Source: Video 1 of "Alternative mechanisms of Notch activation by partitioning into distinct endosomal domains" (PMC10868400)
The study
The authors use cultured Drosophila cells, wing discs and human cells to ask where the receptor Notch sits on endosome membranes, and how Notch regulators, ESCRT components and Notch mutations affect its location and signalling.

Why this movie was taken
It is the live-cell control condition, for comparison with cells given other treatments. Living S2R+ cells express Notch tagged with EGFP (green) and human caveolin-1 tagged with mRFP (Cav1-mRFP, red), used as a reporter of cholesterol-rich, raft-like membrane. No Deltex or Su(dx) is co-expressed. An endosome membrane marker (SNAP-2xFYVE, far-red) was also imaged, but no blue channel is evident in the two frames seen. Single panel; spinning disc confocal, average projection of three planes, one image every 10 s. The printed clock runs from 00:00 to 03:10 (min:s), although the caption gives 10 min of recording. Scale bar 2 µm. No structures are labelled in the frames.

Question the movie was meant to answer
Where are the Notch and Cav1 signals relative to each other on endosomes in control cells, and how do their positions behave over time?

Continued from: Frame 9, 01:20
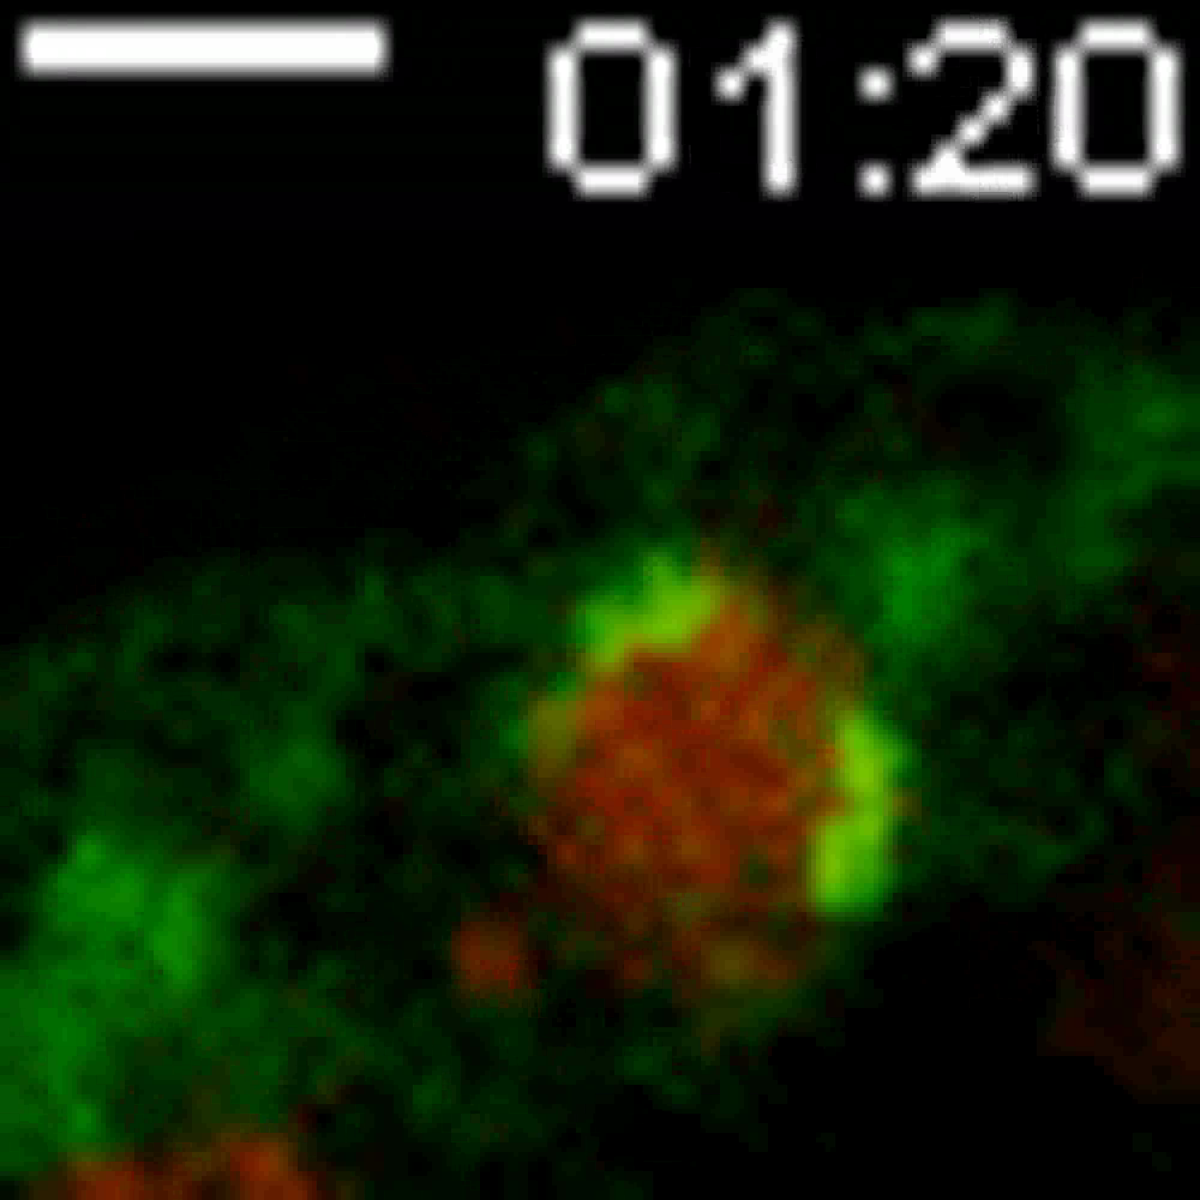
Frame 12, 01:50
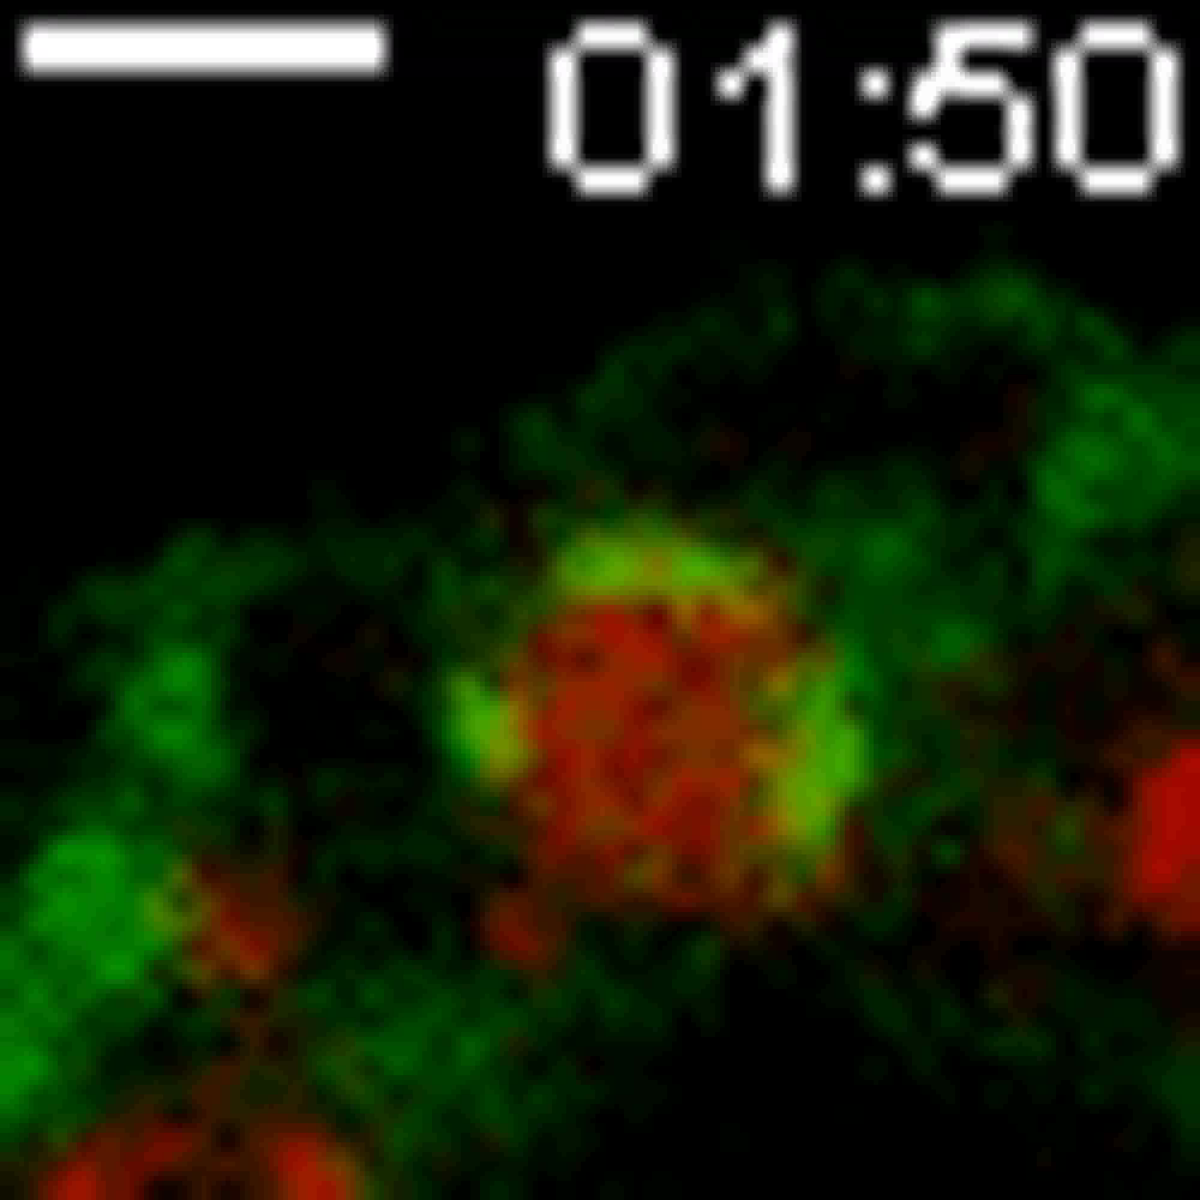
The compartment now carries three Notch domains instead of two main ones, which argues against steady consolidation. A weak mixed zone on the previously Notch-poor flank strengthened by 01:40 and persists at 01:50 as a roughly 0.4 µm spot. Diffuse Notch may have clustered there, or tilt may have brought an existing domain into the imaged planes; no arriving carrier is visible.

The two established domains keep nearly the same angular positions, so the earlier sliding has largely paused, consistent with intermittent movement. The formerly travelling domain compacted by 01:40, then broadened with a Cav1-overlapping inner edge. Notch may be spreading laterally, but this shape change could also reflect tilt; the Cav1-bearing centre remains Notch-poor.

Nearby, a Cav1-rich body appeared at 01:40 and faded within 10 s, probably by leaving focus. The small Cav1-rich body now abuts the compartment yet stays distinct, so fusion is not shown.

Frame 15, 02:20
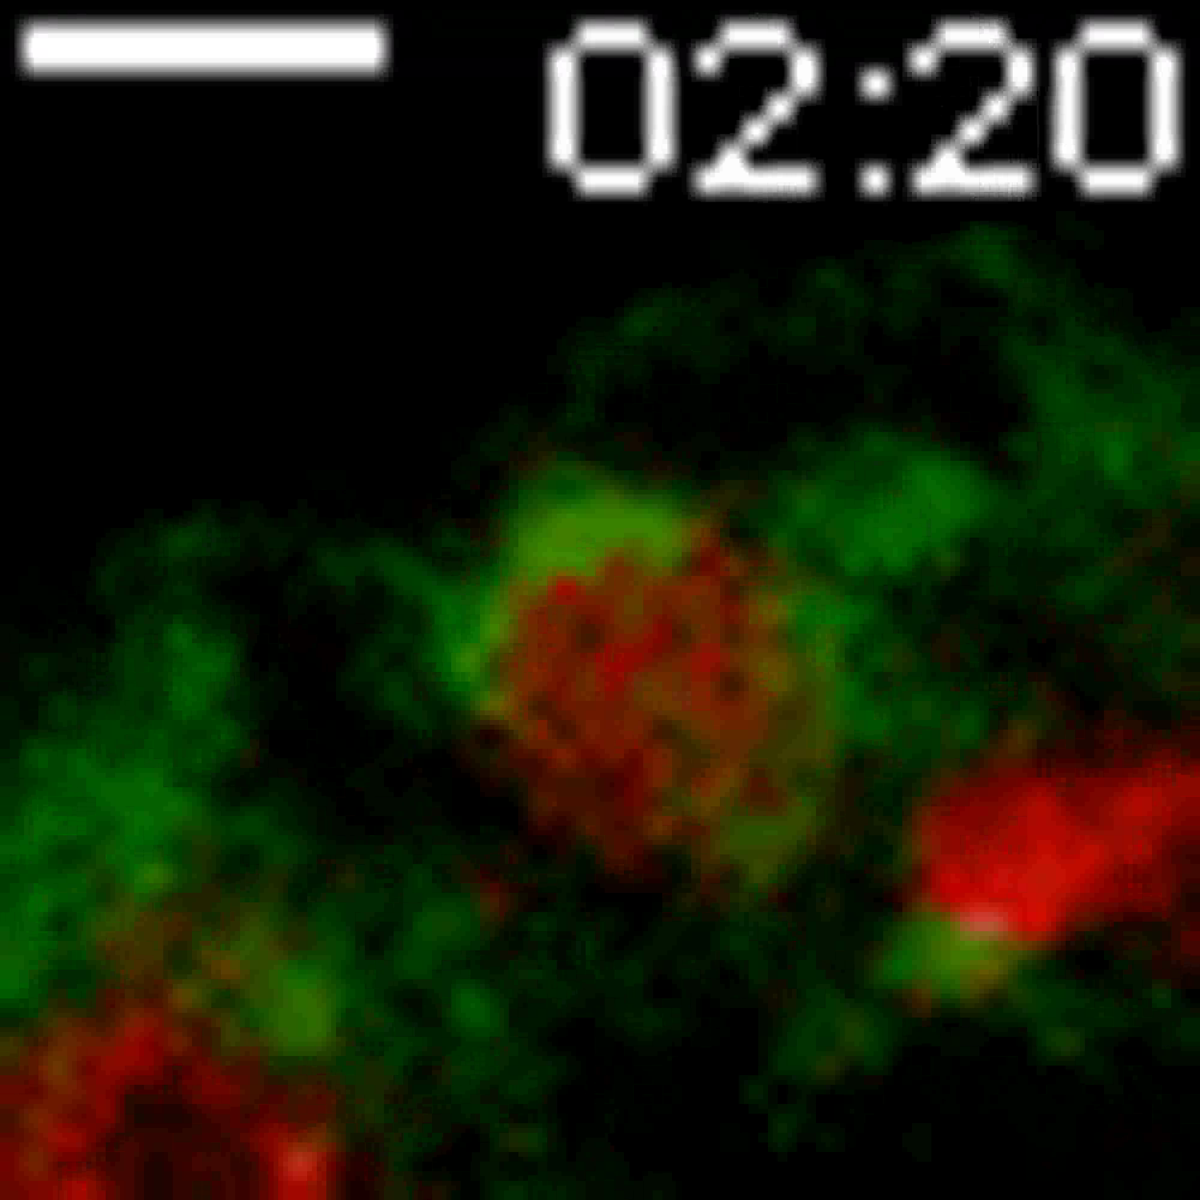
The large compartment loses most of its Notch signal from one flank while keeping it on the other, where two domains join. The broad patch facing the cytoplasmic Notch cluster split by 02:00 into a small focus and a mixed Notch-Cav1 streak, and is now a faint band; clustered Notch on that side has fallen by about three quarters since 01:50. Cytoplasmic Notch did not dim and the compartment's Cav1 fell only slightly, so bleaching or a general loss of focus is an unlikely cause. The patch may have dispersed or tilted out of the imaged planes. Sorting inward is also possible, but no budding carrier is visible and Notch over the compartment's centre did not rise.

The domain facing the cell edge shifted about 0.3 µm toward the recent third spot and now forms a continuous arc with it. Its total Notch is nearly unchanged, so the arc does not visibly collect what the other flank lost.

A Cav1-rich body has entered from the side, with a Notch patch on one flank, repeating the large compartment's polarised layout. A pale spot at their junction could be the FYVE endosome marker, but is too small to be sure. Another Cav1 compartment nearby shows a dark centre, consistent with Cav1 in its limiting membrane.

The small Cav1 body beside the large compartment has faded to a trace, with no sign of fusion.

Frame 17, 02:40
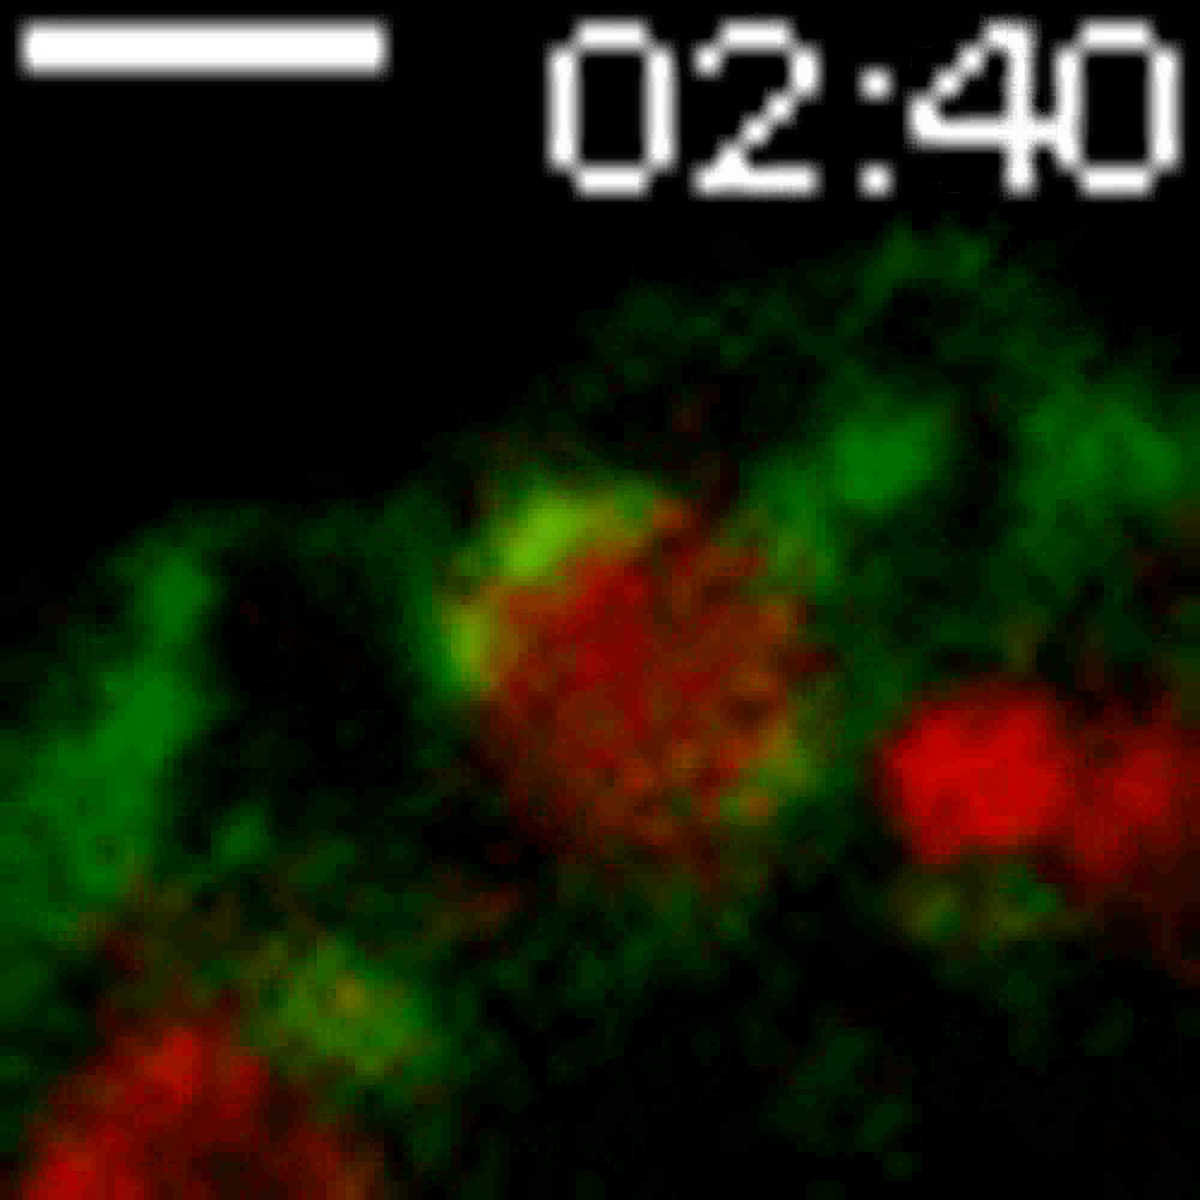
The large compartment compacts the Notch on its cell-edge flank: the broad arc there has resolved into two brighter, nearly touching foci by 02:40, both overlapping Cav1. The peak brightness there rises by about 30%, but the flank's total clustered Notch rises by less than a tenth, so this is mostly existing Notch drawing together. On the opposite flank, the faint Notch band strengthened slightly at 02:30, then shrank to a weak mixed spot. Notch may be moving between domains through the limiting membrane, but tilt could brighten one side and dim the other, so net transfer is not shown.

The neighbouring Cav1-rich body changes from an elongated mass to a round body with a narrower junction to a second lobe. This could be fission beginning, or two touching compartments coming into view. Its Notch patch first compacts, then dims into two fragments slightly apart from the Cav1 signal, so its polarity was short-lived. The pale junction spot lasted only one frame and is poor evidence for FYVE.

The other Cav1 compartment keeps Notch beside it, but its dark centre has partly filled, probably because the planes now catch more of its surface.

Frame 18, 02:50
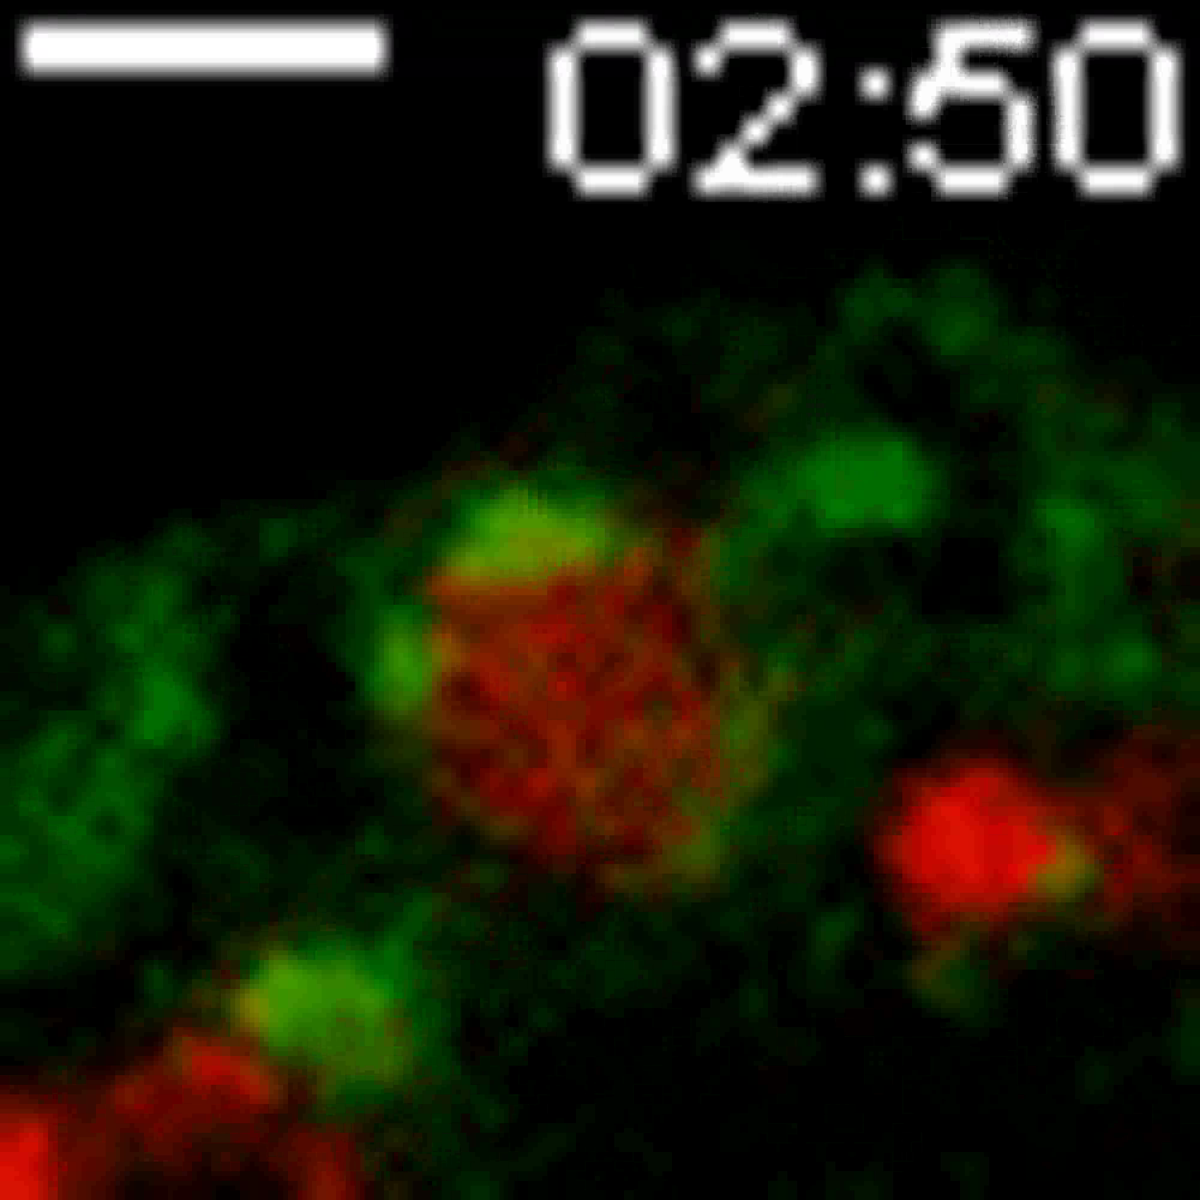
The large compartment keeps its Notch polarised toward the cell edge, but the two foci there are separating rather than fusing. Their centres move from roughly 0.7 to 1 µm apart. One stays put relative to the compartment while the other slides a little along the rim and broadens into a cap that still overlaps Cav1, so the domains can probably move independently in the limiting membrane, though tilt could contribute. On the opposite flank, the weak Notch spot becomes a faint band along the rim, again with no carrier seen leaving.

The neighbouring Cav1-rich body moves about 0.4 µm and a small mixed Notch-Cav1 spot now sits at its junction with the dimming second lobe. One of the Notch fragments may have shifted there. The lobe's fading suggests loss of focus and adds no support for fission.

In the other Cav1 compartment the dark centre has returned, supporting Cav1 in its limiting membrane. The Notch patch at its edge has brightened and compacted, remaining largely beside the Cav1 rim.

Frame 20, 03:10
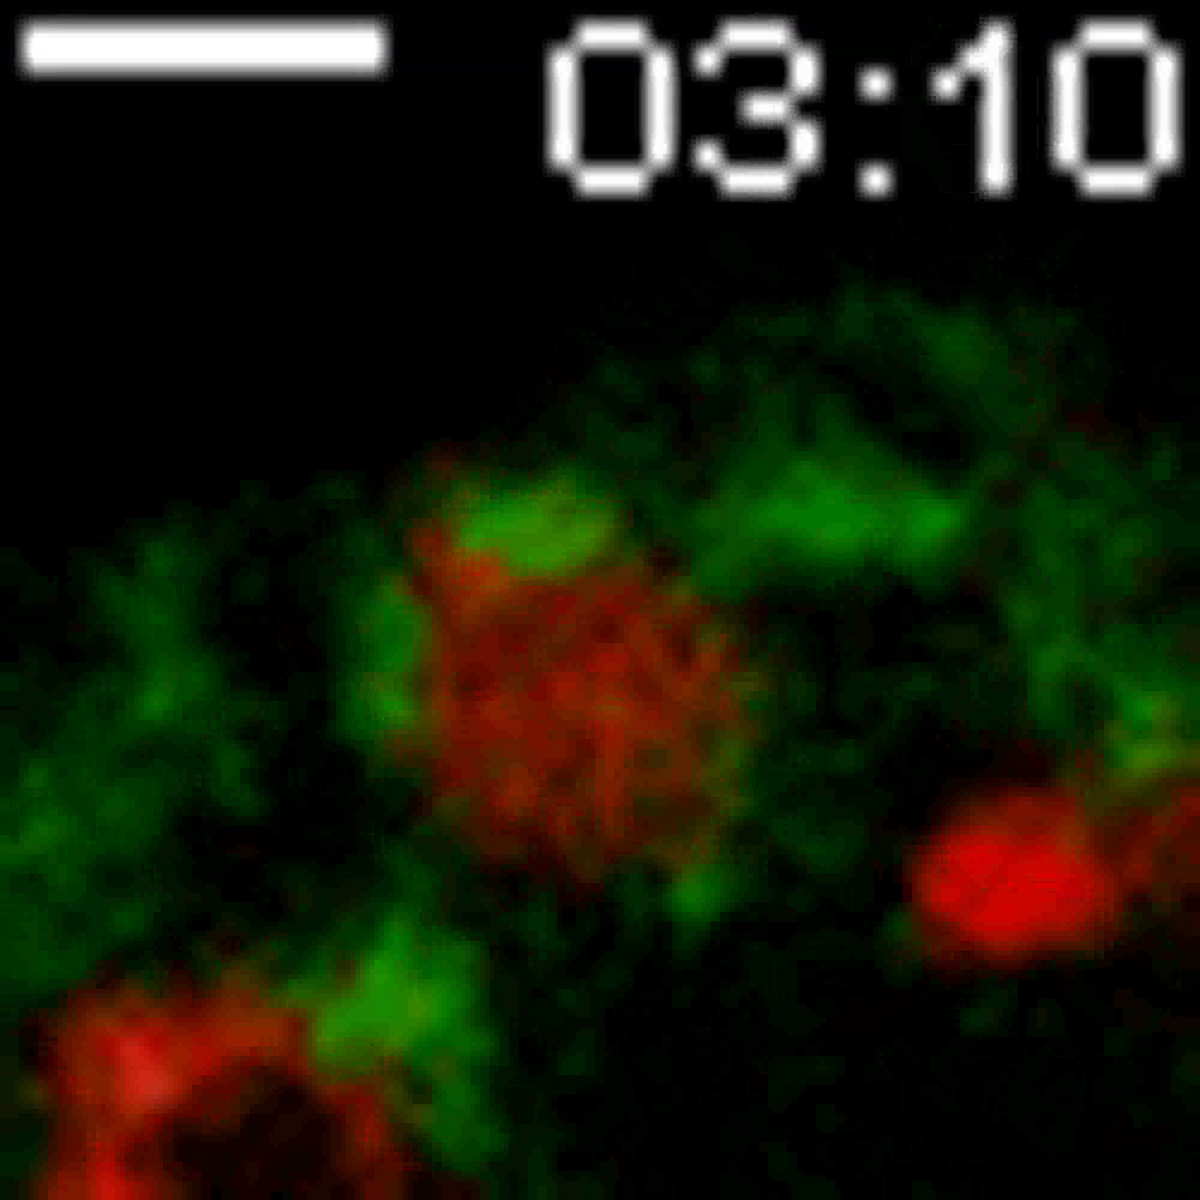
The large compartment now holds its two cell-edge Notch domains apart: their centres settle at about 1.1 µm, and a Cav1-bright stretch of rim lies between them by 03:10. One domain lengthens into a crescent largely outside the Cav1 signal. The cap still overlaps Cav1 at 03:00 but lies mostly outside it at 03:10. Notch and Cav1 thus probably occupy adjoining membrane domains whose apparent overlap varies as the membrane flows or tilts. On the opposite flank almost no clustered Notch remains beyond a small spot at the rim; budding is not shown.

The other Cav1 compartment comes further into view, with a Cav1 rim around a dark centre, supporting Cav1 in its limiting membrane. Its Notch patch briefly overlaps Cav1, then extends along the outer flank. The neighbouring Cav1 body loses the mixed spot at its junction, without fission.

In this control cell, Notch therefore remains clustered, sometimes sharing Cav1-bearing membrane and sometimes beside it, while its domains move and reshape within seconds. Since 01:50 the compartment has lost more than half of its clustered Notch while cytoplasmic Notch held steady, so the loss is local, through dispersal, sorting or movement out of the imaged planes. Without consistent FYVE signal, endosomal identity remains inferred.

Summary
S2R+ cells continually internalise Notch. From other work, endosomes recycle it, retain it on their limiting membrane or sort it inward for degradation (PMC8466058), and retained Notch can sometimes signal without ligand (PMC8961608). In this control cell, a roughly 2 µm, Cav1-bearing compartment, probably an endosome, keeps Notch in a few patches at its rim from 00:00 to 03:10, while its centre stays Notch-poor.

The patches are mobile. They change shape within 10 s, join and separate by 00:40 (though all rim patches dim together at 00:30), and regroup into two main domains by 01:00. One then reverses its drift and moves about 0.8 µm back along the rim by 01:20 while the other stays nearly in place. A third spot appears by 01:50. The domain facing the cytoplasmic Notch cluster then loses about three quarters of its signal by 02:20, without a matching gain on the cell-edge flank, where Notch compacts into two foci at 02:40. Two domains about 1.1 µm apart remain there at 03:10.

Lateral movement in the membrane probably explains much of this, but tilt and focus changes contribute an unknown share. Small Cav1 bodies come and go nearby; no fusion, fission or carrier delivery is shown.

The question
The movie answers this partly. Notch is clustered at the rim, beside or partly overlapping Cav1, rather than spread evenly with it. Cav1 under the two main patches is about 60 to 80% of its central level at 00:00, near 100% at 00:40 and 01:20, and about 30% at 03:10, when a Cav1-bright stretch lies between them. A Cav1-bright spot sits beside one Notch patch at 00:20 and coincides with it at 00:40. The two domains therefore meet and part rather than staying locked together or always apart. A second compartment, with a Cav1 rim and dark centre, also has Notch along its outer flank at 03:10. Clustering persists, while patch position and overlap change within tens of seconds. Averaging three planes blurs overlap, FYVE is not consistently evident to confirm endosomes, and one cell over 190 s cannot show how typical this is.

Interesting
First, Notch domains move independently: between 01:00 and 01:20 one travels while another stays put, and their separation shortens from 2.0 to 1.6 µm. Something may hold Notch together as a mobile raft, or anchor some domains but not others. Confidence is moderate, because tilt could mimic this. Fast volumetric imaging with cholesterol depletion or clathrin/ESCRT labelling would test it.

Second, Cav1 fills the large compartment's projection but outlines a dark centre in its neighbour at 03:10. In the study's Shrub-depleted cell, a compartment of similar size stays hollow even when seven planes are averaged, so averaging alone need not fill it. The large one here may hold Cav1 on internal vesicles, which ESCRT-III would help form. Confidence is low to moderate; thin optical sections or correlative electron microscopy would decide.

Third, after 01:50 the compartment loses more than half of its clustered Notch while cytoplasmic Notch stays steady. This could be inward sorting, dispersal, or a domain turning out of the imaged planes; Notch over the centre also declines, so nothing shows it being gathered inside. Confidence in the loss is fair, in its cause low. Full-depth imaging with photoactivated Notch, with and without ESCRT function, would separate these. The Cav1-poor Notch cluster nearby, seen from 00:40 to 03:10, could be a recycling or biosynthetic store that exchanges Notch with the compartment, but exchange is not shown; Rab11 and Golgi markers would identify it.

